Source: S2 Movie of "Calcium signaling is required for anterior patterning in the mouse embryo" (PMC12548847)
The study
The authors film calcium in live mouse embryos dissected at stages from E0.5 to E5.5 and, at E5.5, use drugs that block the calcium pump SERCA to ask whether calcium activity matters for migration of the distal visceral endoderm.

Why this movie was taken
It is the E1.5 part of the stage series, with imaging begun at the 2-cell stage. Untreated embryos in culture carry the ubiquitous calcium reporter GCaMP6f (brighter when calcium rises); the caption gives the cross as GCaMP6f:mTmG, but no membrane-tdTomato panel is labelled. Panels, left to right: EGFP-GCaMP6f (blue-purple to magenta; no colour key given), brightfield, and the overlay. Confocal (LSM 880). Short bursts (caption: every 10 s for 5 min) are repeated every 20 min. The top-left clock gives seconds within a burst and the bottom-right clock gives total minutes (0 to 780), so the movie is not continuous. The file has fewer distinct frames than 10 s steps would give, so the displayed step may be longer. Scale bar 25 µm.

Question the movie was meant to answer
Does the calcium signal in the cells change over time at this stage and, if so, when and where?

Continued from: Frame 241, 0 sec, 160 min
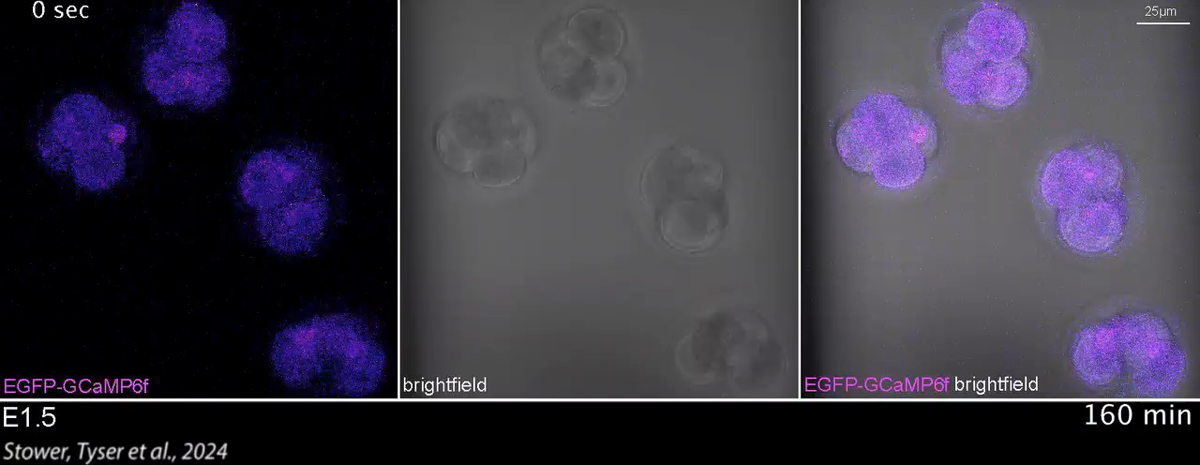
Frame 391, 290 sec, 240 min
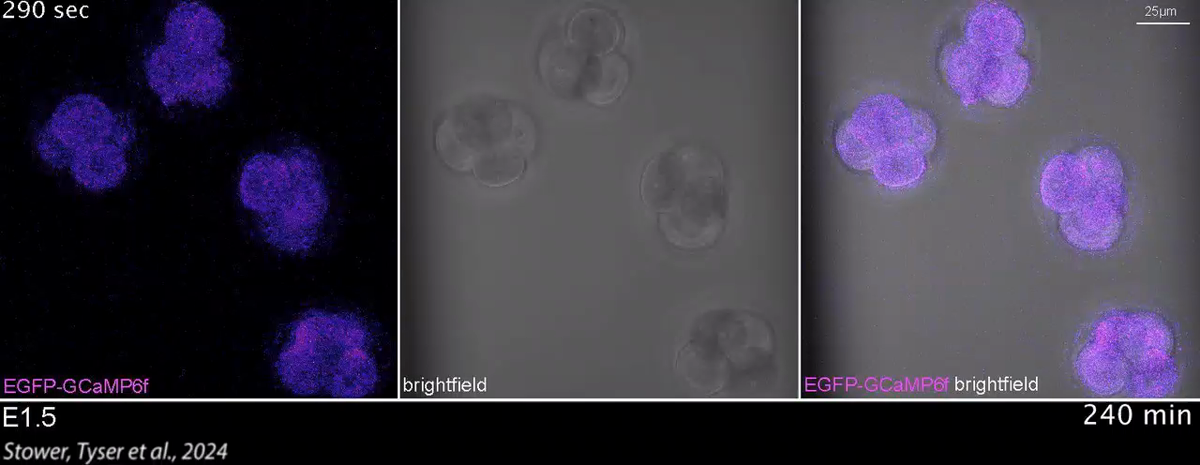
The probable polar body on the leftmost embryo shows the clearest change, while the blastomeres stay at resting calcium. Its signal keeps climbing, to more than two and a half times its neighbours by 220 to 240 min, and is then gone by the sample labelled 290 seconds, leaving a small speckled remnant no brighter than the cells. All four embryos' views step at the same point, so the loss probably fell in the unfilmed gap before the next burst. A body whose calcium had climbed for over 90 minutes and then lost its reporter would fit death and rupture; falling calcium or drift out of focus remain possible, though the blastomeres around it did not change.

The right-hand embryo's second lower daughter comes gradually into view between 160 and about 240 min. It brightens and separates over several bursts with no sudden step, so the two daughters were more likely already present at 140 min and are now sliding apart inside the zona than newly divided. The lowest embryo likewise packs into a more compact cluster of lobes, its cell number still uncertain.

No whole blastomere brightens and recovers in bursts sampled every 30 seconds. A tiny bud visible on the top embryo from 180 min persists, perhaps a polar body or cytoplasmic fragment.

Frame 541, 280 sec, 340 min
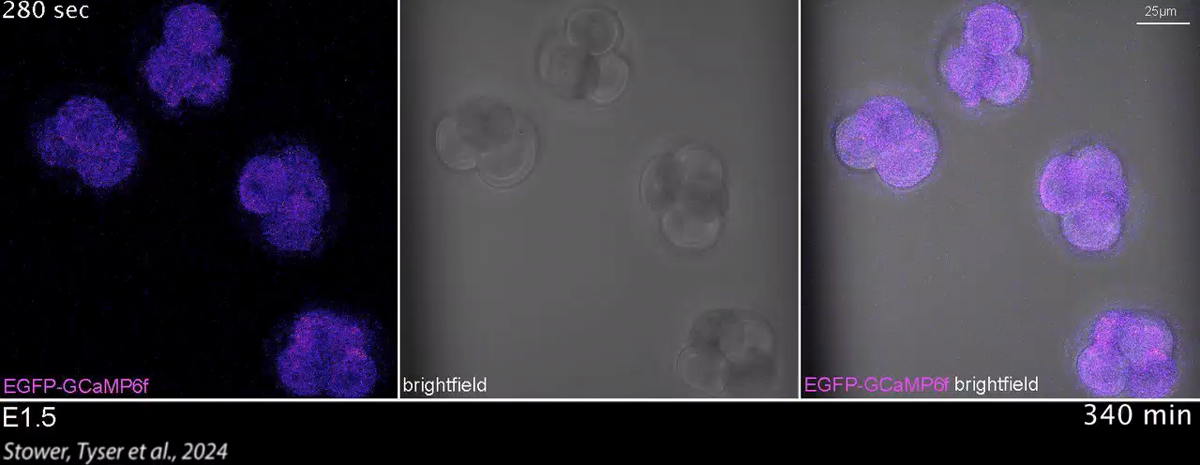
The blastomeres are probably in interphase after second cleavage, with calcium still near rest. Dim centres, likely nuclei, recur in the right-hand embryo's left cell and in one cell of the lowest embryo, whose lobes otherwise hold their places. No whole cell brightens and recovers in any of these bursts, followed at 30-second steps, though spikes in the gaps would be missed.

The leftmost embryo's sphere does not regain its earlier signal. From 260 to 340 min only a small, speckled remnant remains at its site, about as bright as the blastomeres. A calcium transient would leave a dimmer but intact sphere, so this lasting, granular remnant favours the earlier idea that a polar body died and lost most of its contents. The top embryo's bud also stays brighter than the cells, and may be a second such body with concentrated reporter or raised calcium.

By the sample labelled 280 seconds, the leftmost embryo's lower lobe gives way to a broader cell that reaches toward the remnant. The views of all four embryos step together here, so the shift probably fell in an unfilmed gap. Its cells probably rotated together within the zona, without a visible furrow or calcium rise.

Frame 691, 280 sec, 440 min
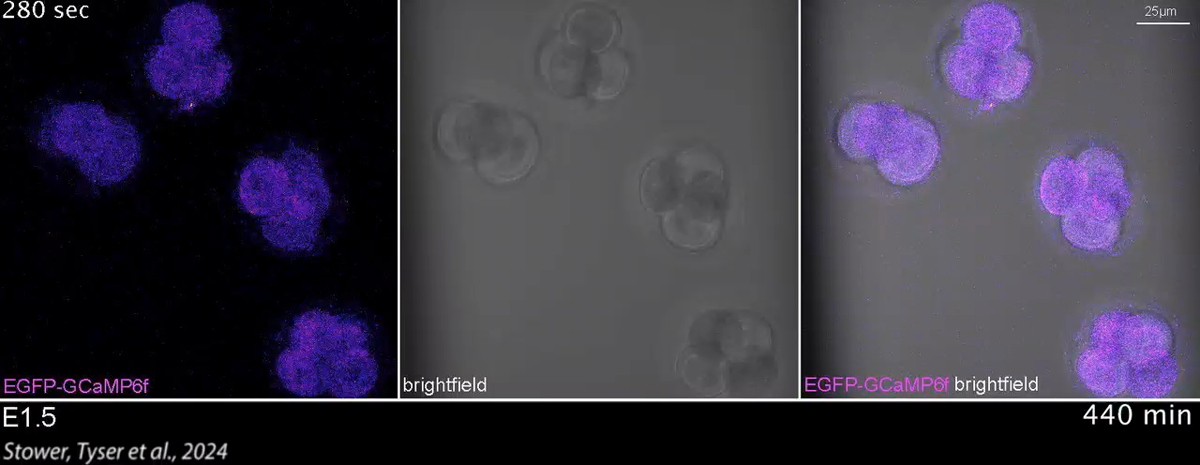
The blastomeres are probably partway through their 4-cell interphase, with calcium still near rest. Dim centres, likely nuclei, persist in the right-hand embryo's left cell and in some cells of the lowest embryo, and no whole cell brightens and recovers in bursts followed at 30-second steps. Mouse 4-cell embryos usually take about half a day to cleave again, so a lack of division is expected. Spikes in the unfilmed gaps remain possible.

The leftmost embryo gradually loses its projecting side lobe behind the upper cell, leaving a two-lobed profile. Its cells have more likely rotated behind one another within the zona than fused or reversed a division, and brightfield still shows overlap.

The top embryo's bright bud sits beneath one lower cell until about 400 min, then shifts during the 420 min burst to the cleft between the two lower cells and stays there, while those cells barely move. It is therefore probably a loose polar body or fragment rather than a blastomere bulge. It also looks brighter once at the cleft, which could reflect calcium, focus or its new position.

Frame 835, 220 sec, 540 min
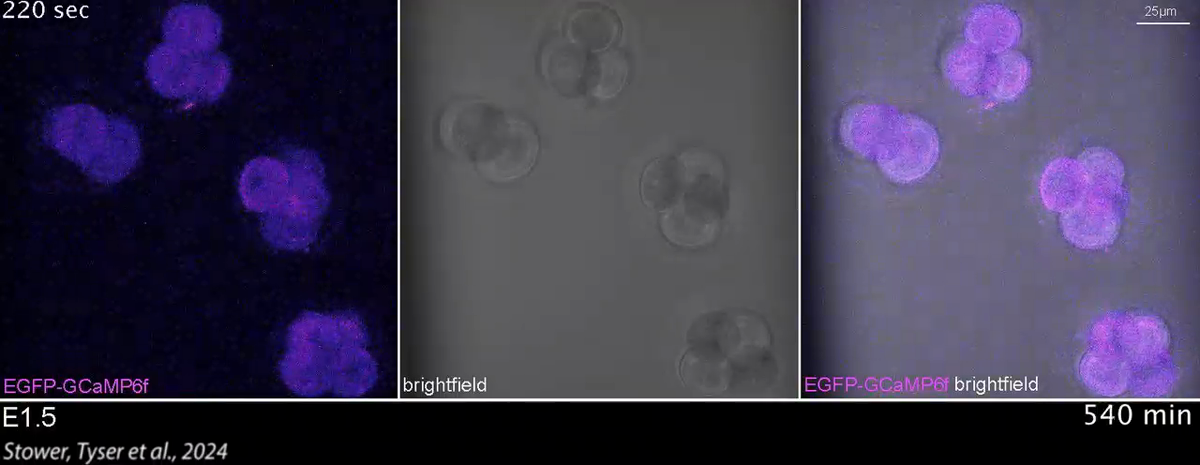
The blastomeres stay in a calcium-quiet 4-cell interphase, with no sign of a third cleavage. The clearest evidence is the right-hand embryo's left cell, whose dim centre, probably an intact nucleus excluding GCaMP6f, persists in the same place from 440 to 540 min. No cell rounds up or furrows, and none brightens and recovers in bursts followed at 30-second steps; the faint glow at 540 min also fills the empty medium, so it is not calcium. Spikes in the unfilmed gaps could still be missed.

The small brighter patch where the right-hand embryo's cells meet also lasts throughout, and has brightened only slowly over hours. A calcium transient would not behave like that, so overlapping cytoplasm, accumulating reporter or a trapped polar body is likelier. The top embryo's bright bud stays near the cleft between its lower cells, still consistent with a polar body or fragment.

The cells keep distinct, rounded outlines, as expected before compaction, which in mouse normally begins at the 8-cell stage. The leftmost embryo stays two-lobed, so its hidden cells cannot be assessed.

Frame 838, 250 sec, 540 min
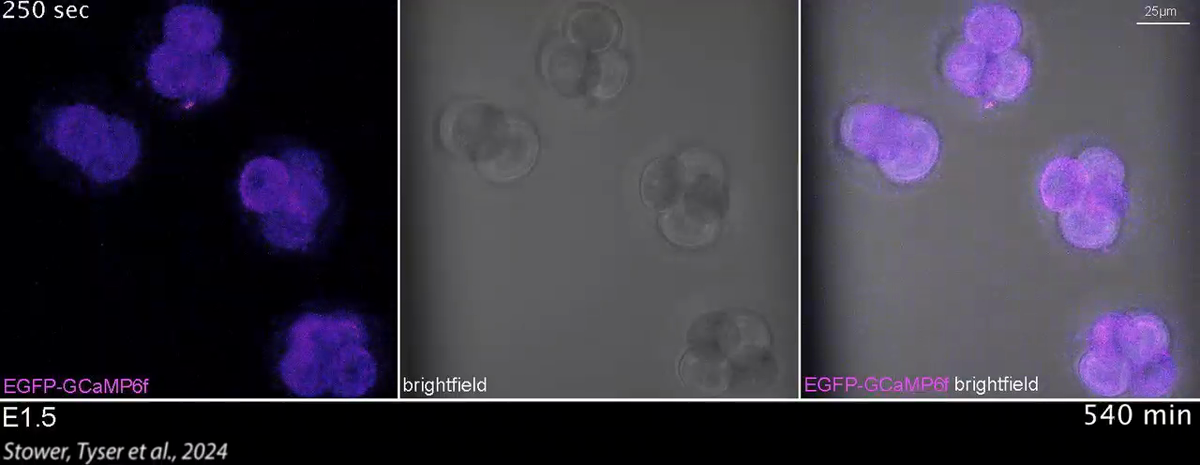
The blastomeres did not visibly change their calcium over these 30 seconds. No cell brightens against its neighbours or dims back afterwards, as expected if pumps and stores are balanced near rest in 4-cell interphase. The glow in the empty medium drops and the grain smooths in every embryo together, so this is an imaging change and not calcium clearance.

The right-hand embryo's left cell keeps its dim centre in the same place, so its nucleus is probably still intact. A dim centre is also easier to see in the lowest embryo's right-hand cell, probably another interphase nucleus revealed by the lower noise rather than newly formed. The patch where the right-hand embryo's cells meet looks softer but stays put. With the drop shared across the field, that fits overlapping cytoplasm or a trapped polar body better than a fading calcium release. The top embryo's bud also holds its brightness and position.

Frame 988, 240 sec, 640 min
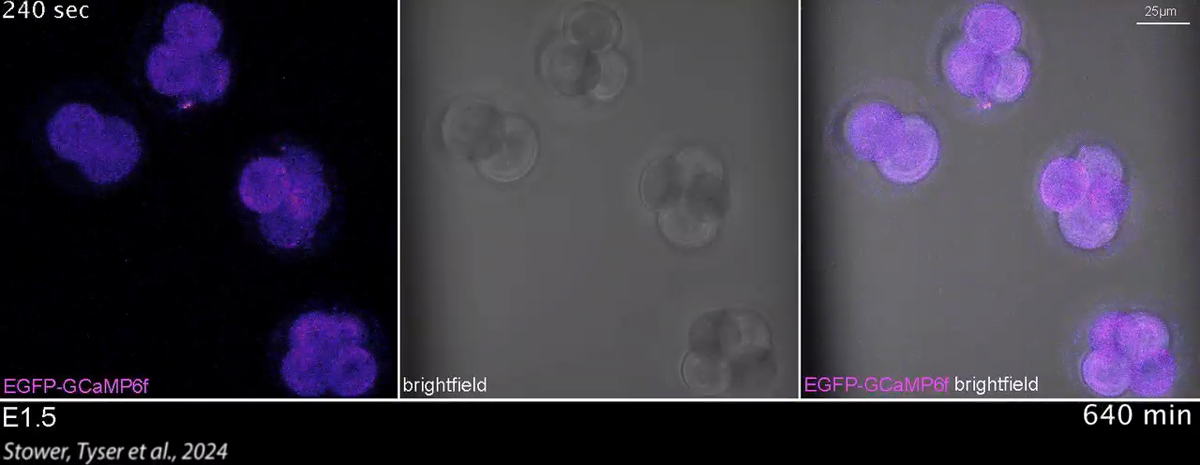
The blastomeres remain calcium-quiet in the 4-cell stage, and no third cleavage is visible. No whole cell brightens and recovers against its neighbours between 540 and 640 min in bursts followed at 30-second steps, though spikes in the gaps could be missed.

The right-hand embryo's left cell may be turning or drifting relative to the focal plane. Its dim centre, clear and steady until about 560 min, grows shallower from burst to burst and is only faint by 640 min, while the cell stays round and undivided. Nuclear envelope breakdown would let GCaMP6f mix into that region within minutes, whereas this fading takes more than an hour, so a nucleus sliding slowly out of the focal plane fits better. The cell shows no furrow or accompanying calcium rise. The upper cell beside it has a more angular edge, perhaps a passing shape change.

The leftmost embryo's two visible cells have a clearer cleft but keep their arrangement, with no sign of compaction. The top embryo's bright bud persists, consistent with a polar body or fragment.

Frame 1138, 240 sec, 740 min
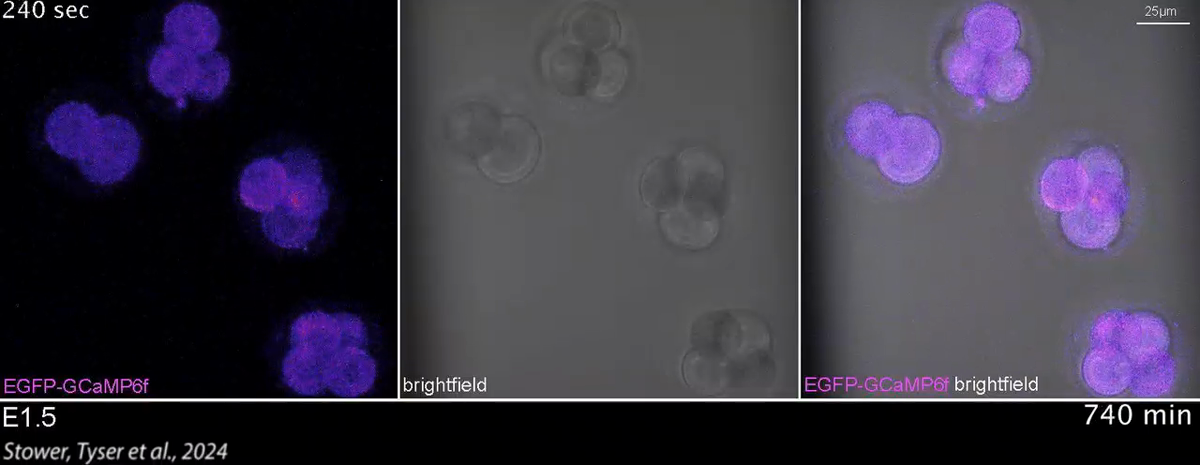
The blastomeres remain in a calcium-quiet 4-cell interphase: no whole cell brightens and recovers and none rounds up or furrows between 640 and 740 min, in bursts followed at 30-second steps.

The right-hand embryo's left cell is still one undivided sphere. Its faint dim centre holds through about 700 min and is barely detectable by 740 min. Mitosis in cleavage-stage mouse embryos takes roughly an hour or so, so a cell that had broken down its nuclear envelope at 640 min should have divided by now; slow drift of the nucleus out of the focal plane better explains the fading. A dim centre stays clear in the lowest embryo's right-hand cell, so that nucleus is probably intact. The bright patch where the right-hand embryo's cells meet persists, still too long-lived for a transient.

The top embryo's bud changes most. It is bright and irregular until about 700 min, dims and shifts slightly during the 720 min burst, and is smaller and rounder at 740 min. If it is a polar body or fragment, its calcium may have fallen, but rotation or a different focal section could do the same. The adjoining blastomeres show no matching change, so whatever happened seems confined to the bud.

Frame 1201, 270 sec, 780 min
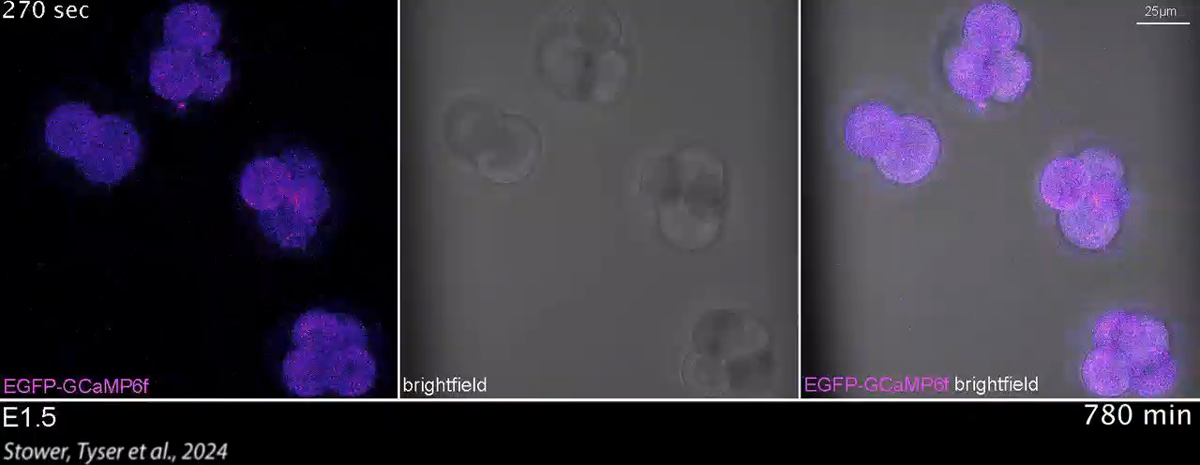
The blastomeres end the movie calcium-quiet and still at about the 4-cell stage. Through the 760 and 780 min bursts no whole cell brightens and recovers, none rounds up or furrows, and every embryo keeps its arrangement. Only 10 to 11 hours have passed since the probable second cleavages, so a third need not have begun, and the distinct, rounded cell outlines show no compaction.

The right-hand embryo's left cell and the top embryo's lower left cell now look nearly uniform, with little sign of a dim centre. Either nucleus may lie out of the focal plane, or the envelope may have broken down before a third mitosis; with no furrow, the movie cannot tell. The lowest embryo's right-hand cell still shows a dim centre. The top embryo's bud stays small and fairly dim, and its bright point at 270 seconds comes in a single, poorly rendered last frame, so I would not call it a calcium rise.

GCaMP6f has risen slowly in many blastomeres since 140 min, over hours and without oscillation, which fits reporter accumulation or changing depth better than signalling. Across 13 hours, then, these embryos show no convincing blastomere transient, even though they divided. This supports a quiet baseline at this stage, but cannot exclude brief or division-linked spikes, since the divisions probably fell in unfilmed gaps.

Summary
Cleavage-stage blastomeres keep cytosolic calcium low by pumping it out or into the ER, and release from that store would brighten GCaMP6f. Here they divided while staying near rest. At 0 min, three embryos had two cells and the leftmost had three, reaching four by 20 min. The top embryo's upper cell probably divided between 80 and 100 min. Its lower cell, both cells of the right-hand embryo and probably the lowest embryo's cells divided before 140 min, out of sight; because the 120 min burst repeats the 100 min one, that unseen interval may be about 35 minutes. Dim centres mark nuclei, although some at 100 min were probably spindle regions. From 140 to about 240 min the daughters slid apart and packed together. The cells then probably stayed in 4-cell interphase, with rounded outlines and no visible third cleavage or compaction by 780 min. The leftmost embryo's cells rotated into a two-lobed profile between about 340 and 440 min. Hidden cells leave some counts uncertain.

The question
In the blastomeres, no convincing transient was seen over 13 hours. In bursts followed at 30-second steps, no well-placed cell rose and recovered by more than about a tenth, whereas a rise of a fifth lasting a minute would have stood out, and no wave crossed a cell. GCaMP6f did climb slowly in many cells after 140 min, over hours, which more likely reflects reporter amount or depth. The clear, localised change was in a small sphere on the leftmost embryo, probably a polar body: it brightened to about twice its neighbours between about 100 and 140 min, kept rising to more than two and a half times by 240 min, then lost that signal by the next burst and never regained it. Divisions fell in unfilmed gaps, so the movie cannot exclude short or mitosis-linked spikes, which have been reported in the first mitosis [PMC11442298].

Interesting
1. Most second cleavages fell in one unseen interval before 140 min, but the leftmost embryo and the top embryo's upper cell divided earlier. Sisters can therefore differ in cell-cycle timing. I am moderately sure, because overlap obscures cell counts. Continuous z-stacks with a nuclear marker would test this and show whether calcium rises at mitosis.

2. The leftmost embryo's sphere brightened for over 90 minutes and then collapsed to a speckled remnant. This may be a dying polar body whose calcium control failed before it ruptured, but concentrated reporter or focus could contribute. I am fairly sure of the signal change and unsure of its cause and of the sphere's identity. A calcium-insensitive reference fluorophore, DNA staining and a viability dye would separate these.

3. No third cleavage appeared 10 to 11 hours after most probable second cleavages, though two cells lost their dim centres late in the movie. This could be a normal 4-cell interphase nearing its end, nuclei drifting out of focus, or a delay from culture or light exposure. I am confident only that no clear division was seen. Longer filming beside unilluminated siblings would test it.

